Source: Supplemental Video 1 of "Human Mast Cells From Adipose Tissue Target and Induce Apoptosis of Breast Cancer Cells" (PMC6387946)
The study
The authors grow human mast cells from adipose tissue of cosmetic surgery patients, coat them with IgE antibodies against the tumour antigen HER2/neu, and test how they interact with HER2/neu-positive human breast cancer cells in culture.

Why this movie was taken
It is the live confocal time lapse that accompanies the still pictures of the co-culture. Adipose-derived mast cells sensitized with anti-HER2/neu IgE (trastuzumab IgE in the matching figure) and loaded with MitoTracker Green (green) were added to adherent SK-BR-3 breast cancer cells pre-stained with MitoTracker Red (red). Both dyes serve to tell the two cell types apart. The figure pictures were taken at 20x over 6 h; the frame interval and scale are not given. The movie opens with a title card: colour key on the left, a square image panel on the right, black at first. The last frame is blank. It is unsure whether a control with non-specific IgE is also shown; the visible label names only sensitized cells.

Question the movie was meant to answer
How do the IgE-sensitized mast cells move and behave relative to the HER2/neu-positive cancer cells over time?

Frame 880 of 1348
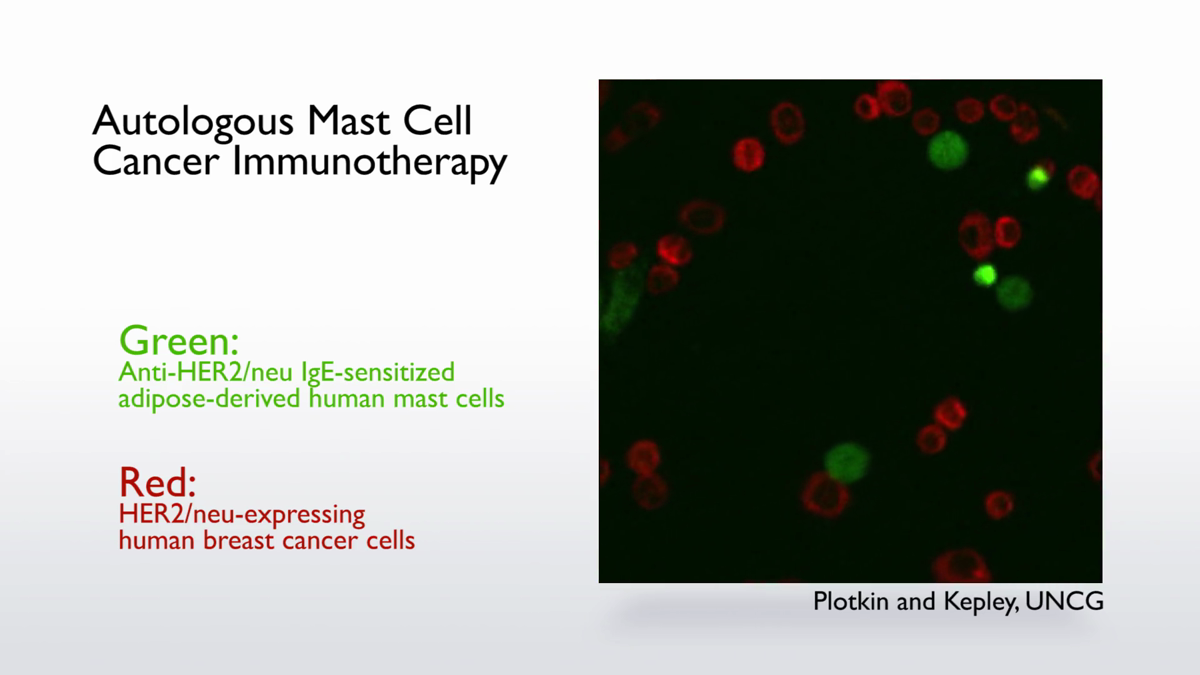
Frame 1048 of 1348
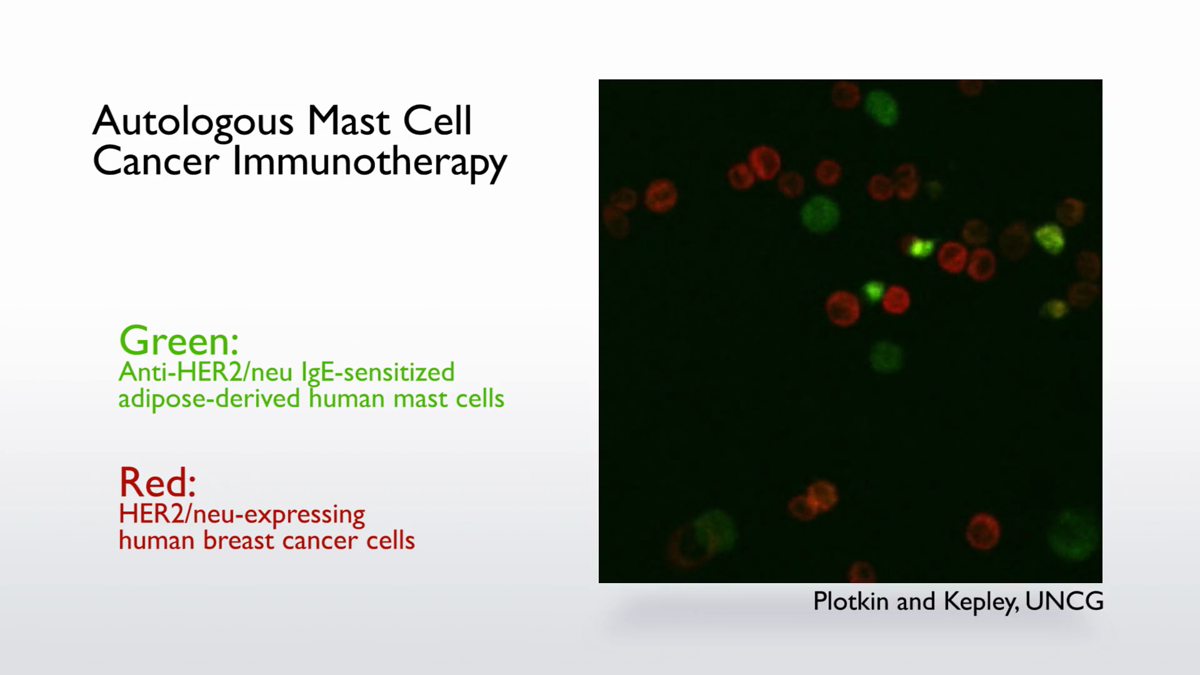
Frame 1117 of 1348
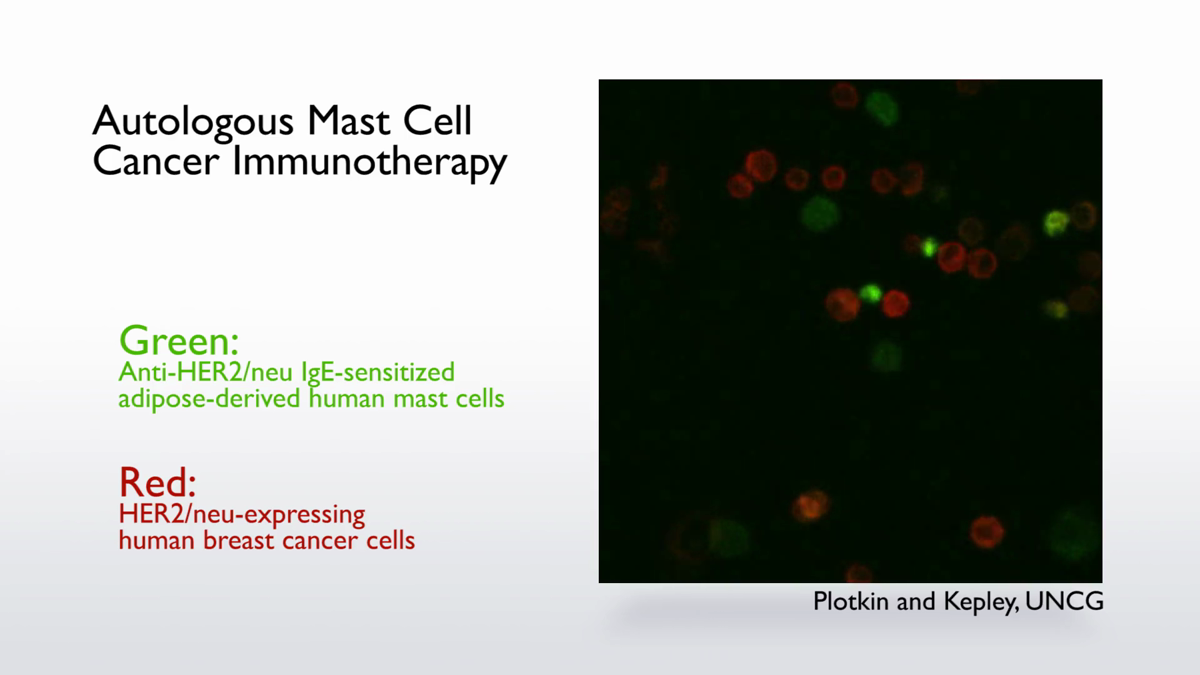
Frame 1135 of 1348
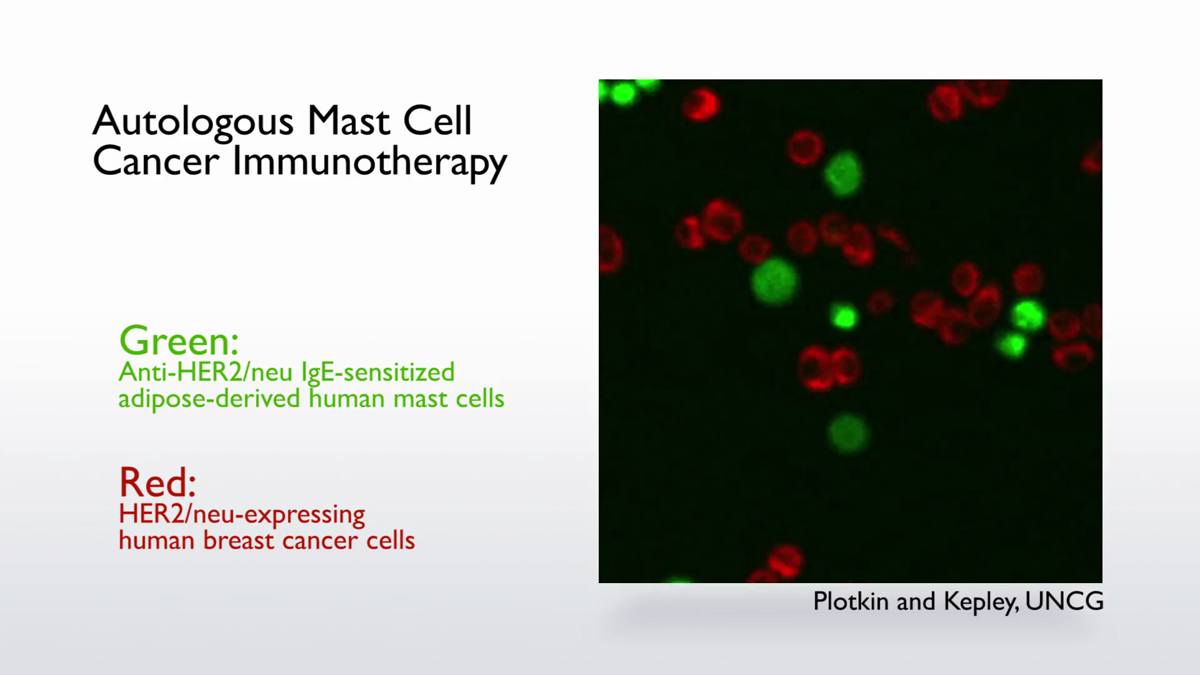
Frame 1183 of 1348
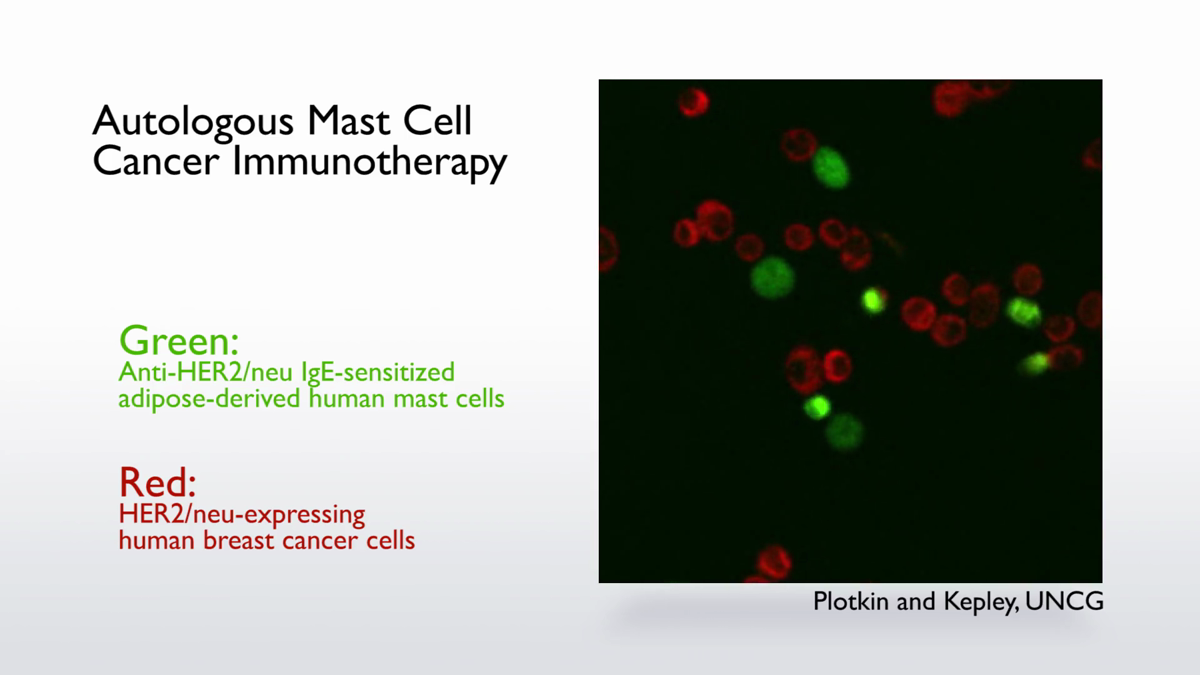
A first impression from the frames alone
Mast cell narrows and passes between two cancer cells as they separate. Seen: the mast cell slides along the larger partner, is narrow and elongated in the junction near 988, and is rounder on the far side by 1026, with the partners farther apart. Established: leukocytes deform through narrow gaps using actomyosin. Inference: it may pry the junction open, but the larger partner had begun to contract and the pair to loosen before it arrived, so it may be using a weakening junction. This is one event, shown more than once.

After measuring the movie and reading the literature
Small mast cell passes between two cancer cells
In one filmed event, a small antibody-coated mast cell slides along a breast cancer cell, narrows as it passes between that cell and its touching neighbour, and ends on the far side beside the smaller one, while the two cancer cells end up clearly apart; whether it caused the parting is untested.

What cannot be tested comes first. There is one event, no depth stack, no adhesion or force marker and no non-specific IgE movie, so the cause of the parting is open.

What is seen is clear. A small bright mast cell rests against the larger of two touching SK-BR-3 cells, slides into the junction, narrows, and rounds up on the far side. The edges of the pair stay at 1 px until frame 973, then stand 12 px apart at 991 and about 15 px at 1000-1027, as the mast cell crosses between them. Its width falls from 22-24 to 13-14 px and its aspect ratio peaks at 1.9 before returning to about 1.1. The second close-up replays the same event, and a stationary bystander excludes drift.

Two limits. The mast cell dims and its measured area does not return, so part of the narrowing may be a move in depth. And it stays beside the smaller partner, so it passes the junction without leaving the pair.

Did it pry them apart? The larger cell was already retracting its tail before contact, and the contact thinned before entry. An open gap appeared only on entry and first matched the mast cell's width. Later widening continued with no mast cell against the larger partner. The neighbours cut both ways. In the close-up, 4 of 4 other touching pairs stayed together. But over both samples 2 of 7 distinct pairs with no mast cell between them widened by 30% or more, one of them not quite touching at the start. Parting therefore happens without an intervening mast cell. The best reading, about 58%, is a crawling cell acting as a spacer in a weakening contact, then independent movement of the larger cell. Self-parting with opportunistic filling is about 20%, prying about 12%, passage above or below about 8%.

The source paper prints the before and after in Figure 3A, where this cell is marked by arrow, but writes only of binding. Its two supplementary pictures could not be displayed. The nearest paper opened, PMC9097604, reports that the same kind of mast cells penetrate and migrate through tumour masses. What is left is a single timed junction crossing of a known kind. Counts of many pairs with and without mast cells, in three dimensions, would decide its meaning.

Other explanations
1. The pair parts by itself and the mast cell fills the opening. About 20%. For: the larger cell rounds up first; 2 of 7 distinct neighbouring pairs with no mast cell between them widened by 30% or more. P1/C4 went from 40 to 65 (doubled pixels; 36 to 56 and gap 11 to 29 px), close but not quite touching at the start. P2, adjacent at the start, went from 30 to 39. Against: the invaded pair shows no open gap until entry, and 4 of 4 touching close-up pairs stayed together.

2. The mast cell actively pries the junction open. About 12%. For: opening coincides with entry and gap equals its width. Against: one event, prior rounding and thinning, 2 of 7 pairs part without a mast cell between, and much of the widening comes later.

3. Passage above or below the pair, narrowing optical. About 8%. For: loss of green and area with partial recovery. Against: both partners shift in step. No z-stack.

4. Drift, splice or replay: rejected for the event; the replay only means n = 1.

Identity caveat: the cell is much smaller and brighter than the large dim green cells, so calling it a typical mast cell rests on the dye and the label alone.

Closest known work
PMC9097604 (opened, passages read; its videos not viewed) is the nearest. Same: HER2 IgE-armed adipose mast cells reported to "penetrate and migrate through the cell tumor masses" and to enter tumour cell bundles (BT474-1261, with SK-BR-3 internalization). Differs: the passages read have no single-junction timing, no narrowing and no parting of an identified pair. Left as new: only the timed single-junction view, n = 1.

PMC6387946 (source, opened): binding, with the before and after states in Figure 3A.

PMC4872059 (abstract only, not opened): TNF-alpha promotes leukocyte migration across epithelial monolayers through CAR. Similar principle, different cells.

PMC6581778 (abstract only, not opened): lymphocytes cross endothelium paracellularly with a rise in F-actin. General precedent.

Searches gave no paper timing a mast cell between two tumour cells; they cover titles and abstracts of open papers only.

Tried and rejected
- Red segmentation in a check included the white slide; only its mast cell columns are used.
- Low-threshold re-segmentation failed and is unused; contraction before contact rests on pictures and on a check from 1177 on. Earlier a check rows catch only part of the larger cell.
- Full-field tracking kept 33 of 141 objects and gave 5 pairs; too lossy for a rate. My first report left out its two widened pairs; a check checked all five by eye, and none has a mast cell between.
- In a check a further pair (57,71)-(77,35) widened from 13 to 24 px far from any bright mast cell. A check (C5) shows one cell splitting into two, so that value is not a pair parting and is not counted. A fourth touching pair, missed by the a check pair list, was found in a check (C6); it stays together.
- The 7 distinct pairs are P1/C4, P2, P3, P4/C3, P5/C1, C2 and C6; overlaps between the two samples were matched by eye.
- A second small mast cell (C7) moves off a small red body and onto another cancer cell. No joined pair is parted there, so it is not a repeat; it shows that such cells move from one red partner to the next.
- Single-frame jumps at 964 and 1231 in mast cell size are measurement-window clipping.

